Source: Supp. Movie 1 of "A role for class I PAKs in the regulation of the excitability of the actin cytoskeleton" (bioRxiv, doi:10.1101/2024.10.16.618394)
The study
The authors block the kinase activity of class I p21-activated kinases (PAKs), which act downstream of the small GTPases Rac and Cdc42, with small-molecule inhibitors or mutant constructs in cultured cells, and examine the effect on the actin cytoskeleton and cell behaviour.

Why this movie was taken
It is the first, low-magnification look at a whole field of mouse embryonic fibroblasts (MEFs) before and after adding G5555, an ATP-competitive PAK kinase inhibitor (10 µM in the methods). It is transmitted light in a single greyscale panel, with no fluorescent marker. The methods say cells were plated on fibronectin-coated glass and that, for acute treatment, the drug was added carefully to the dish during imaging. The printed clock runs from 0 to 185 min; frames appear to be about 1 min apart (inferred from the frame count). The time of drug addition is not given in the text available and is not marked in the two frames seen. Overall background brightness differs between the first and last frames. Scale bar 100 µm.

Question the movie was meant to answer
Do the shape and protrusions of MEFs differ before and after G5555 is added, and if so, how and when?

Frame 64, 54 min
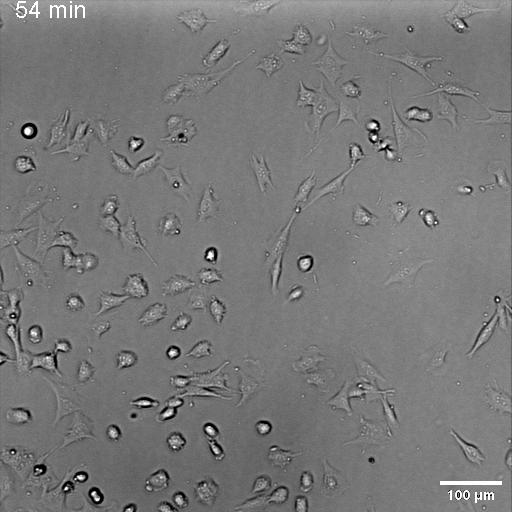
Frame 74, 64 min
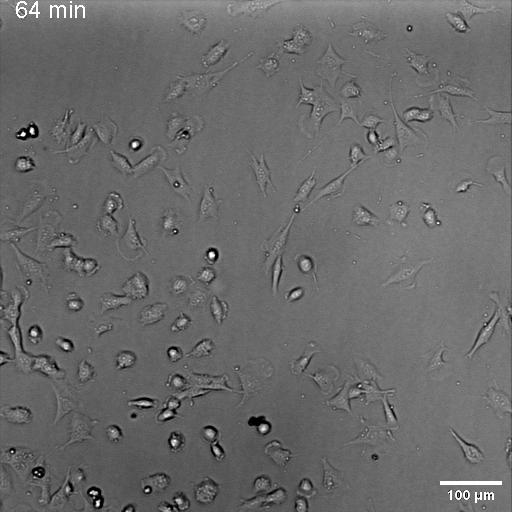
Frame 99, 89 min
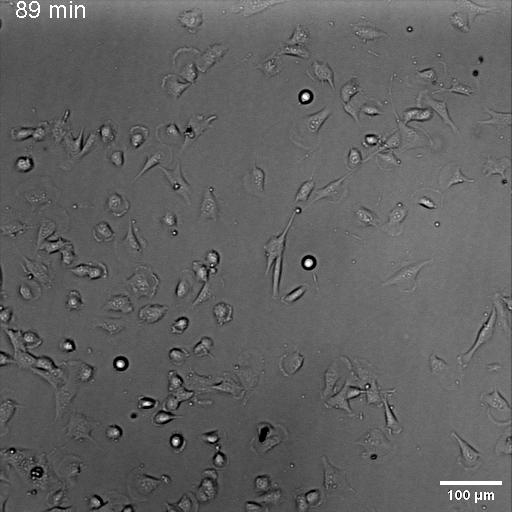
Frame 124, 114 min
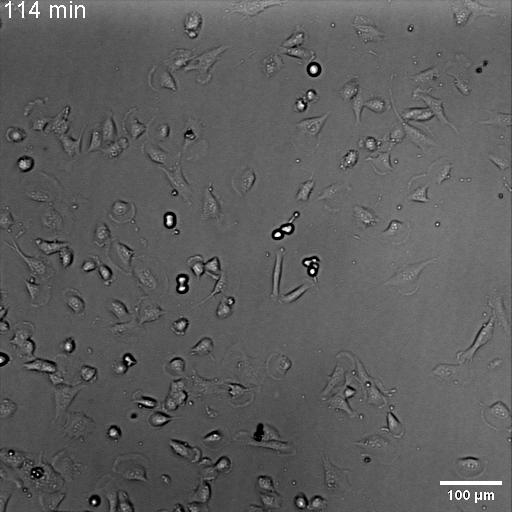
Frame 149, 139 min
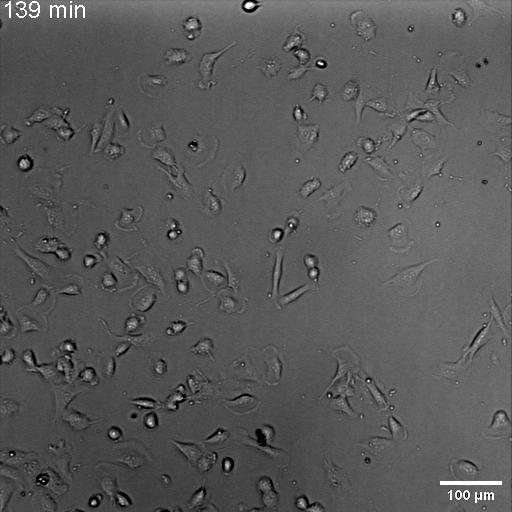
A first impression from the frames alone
Divisions seem to pause after drug addition, cluster about 50-75 min later, then become rare. Seen: my notes log about eight cleavages in the 42 untreated minutes. After addition, only two finish soon (about 55 and 59-61 min), in cells already round or rounding near the time of addition. None is logged from about 61 to 93 min. At least six follow between 93 and 118 min in separate parts of the field, then only about three up to 185 min. Cells that do round still cleave roughly 10-25 min later, much as before addition, so any delay would lie before rounding. Established: late-G2 cells can pause entry under stress, and PAKs have been linked to centrosome maturation and mitotic entry. Inference: addition or PAK inhibition may hold late-G2 cells back for about half an hour and then release them partly together. Counts are small, were made by eye from sampled frames, and could be chance.

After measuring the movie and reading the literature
Cell divisions pause briefly after a drug addition
In one field of mouse fibroblasts, none of 22 cells timed as they rounded up to divide did so in the 36 minutes after a PAK inhibitor was added, and seven did in the next 24 minutes; with so few events and no control addition, chance, handling of the dish and the drug cannot be told apart.

The tests that would decide the cause cannot be run here: there is no vehicle addition, no second field and no cell-cycle marker. What follows separates what is seen from what it might mean.

Fibroblasts round up as they enter mitosis and cleave roughly ten to twenty minutes later. The first reader saw, in stills, divisions stop after the PAK inhibitor, then cluster, then become rare. I searched every frame with a ring-matched detector and viewed every strong object. There are 21 cleavages: eight in the 42 untreated minutes, two at 53-57 in cells already round or rounding at addition, none between 57 and 91, seven at 91-117 and four after 118. None of the 22 timed mitotic roundings falls between 43 and 79.5 min; seven fall in the next 24. The clock may hide up to 5 min at the addition. The sequence the reader described is therefore real in this field.

Once round, cells take as long to cleave as before (median 11.5 v 13 min, p=0.66), so any delay lies before rounding. Other cells rounded and respread without dividing during the gap, so rounding as such was not blocked.

Is the pause more than chance? A gap this long somewhere is ordinary at a constant rate (p=0.15-0.19). A gap starting at the addition is less so: 0.004-0.007 against the untreated rate, 0.02-0.03 against the post-drug rate, but only 0.05-0.14 against the second untreated half. All are post hoc. A fall before drug would explain this, but it is not established: roundings drop 6 to 2 (p=0.29) while cleavages rise 3 to 5. The proposed release fares worse. The cluster is within the untreated rate (7 v 4.5, p=0.17), and from 43.5 to 117 min only 8 roundings occur where 13.8 were due, so held cells were not visibly repaid. Late rarity is marginal (p=0.07 by cleavage, 0.15 by rounding).

I put chance first (about 50%), dish handling second (28%) and PAK inhibition third (17%). Brightness and focus jump at the addition, so handling and drug are confounded.

All five main figures were viewed and the supplement text read; none counts divisions. The nearest paper opened, PMC4490568, notes that Pak1/2 contribute to G2/M timing. Only the acute, transient pause would be new. Vehicle additions over many fields with a G2/M reporter would decide it.

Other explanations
1. Handling (opening the dish, cooling, added liquid) briefly holds cells before mitosis, about 28%. For: brightness jumps 111->136 and focus sharpens at the addition; some cells round without dividing just after. Against: a similar brightness decay at the movie start goes with the highest rounding rate, and no catch-up follows (8 seen, 13.8 expected). Deciding test, vehicle addition: not available.

2. PAK inhibition by G5555 delays mitotic entry, about 17%. For: timing; prior work links group I PAKs to G2/M timing. Against: rounding resumes about 36 min later with drug presumably still present; mitotic duration unchanged; no catch-up. Deciding tests, vehicle, kinase-dead PAK, G2/M marker: not available.

3. Missed divisions, under 5%. Against: every round object found in the gap was viewed and only the two known cells cleave; contrast is higher after the addition (99.5th percentile 63->86). Not covered: the clock and scale-bar corners.

4. Partial synchrony from transfer to L15 medium or plating: inferred only, overlaps with chance.

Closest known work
Nearest opened: PMC4490568. Same: group I PAKs in entry to mitosis; it states that a few studies report Pak1/2 contribute to G2/M timing. Differs: it measures centrosome separation after knockdown, not rounding after an acute inhibitor. Left as new: only a possible pause of about 36 min followed by resumption, which is not attributed here to PAK.
PMC4111676 (May 2014, Rac1-dependent recruitment of Pak2 to G2 centrosomes and mitotic entry): could not be opened; title and citation only. Probably closer.
PMC7470115 (abstract only): a PAK1 inhibitor induces G2/M arrest in breast cancer cells; not a transient pause.
PMC5007458 (abstract only): G2 arrest after DNA damage; a loose precedent for a stress hold, different stimulus.

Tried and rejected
Missed events: every round object found in the gap viewed; only the two known cells cleave. Longer mitosis: no, p=0.66. Title frames as a false gap: removed by the clock; hidden real time would lengthen the pause. Synchronised release: not supported, cluster p=0.17, no catch-up, 8 v 13.8 expected. Falling rate before drug: not established, roundings p=0.29, cleavages go the other way. Lasting fall in rate: p=0.12-0.13; late window p=0.07 by cleavage, 0.15 by rounding. Two long lulls together: p=0.004-0.006, but 0.07 once the edge cell is counted. Overdispersion in 15-30 min bins: rounding p=0.08-0.35, cleavage p=0.05-0.41.

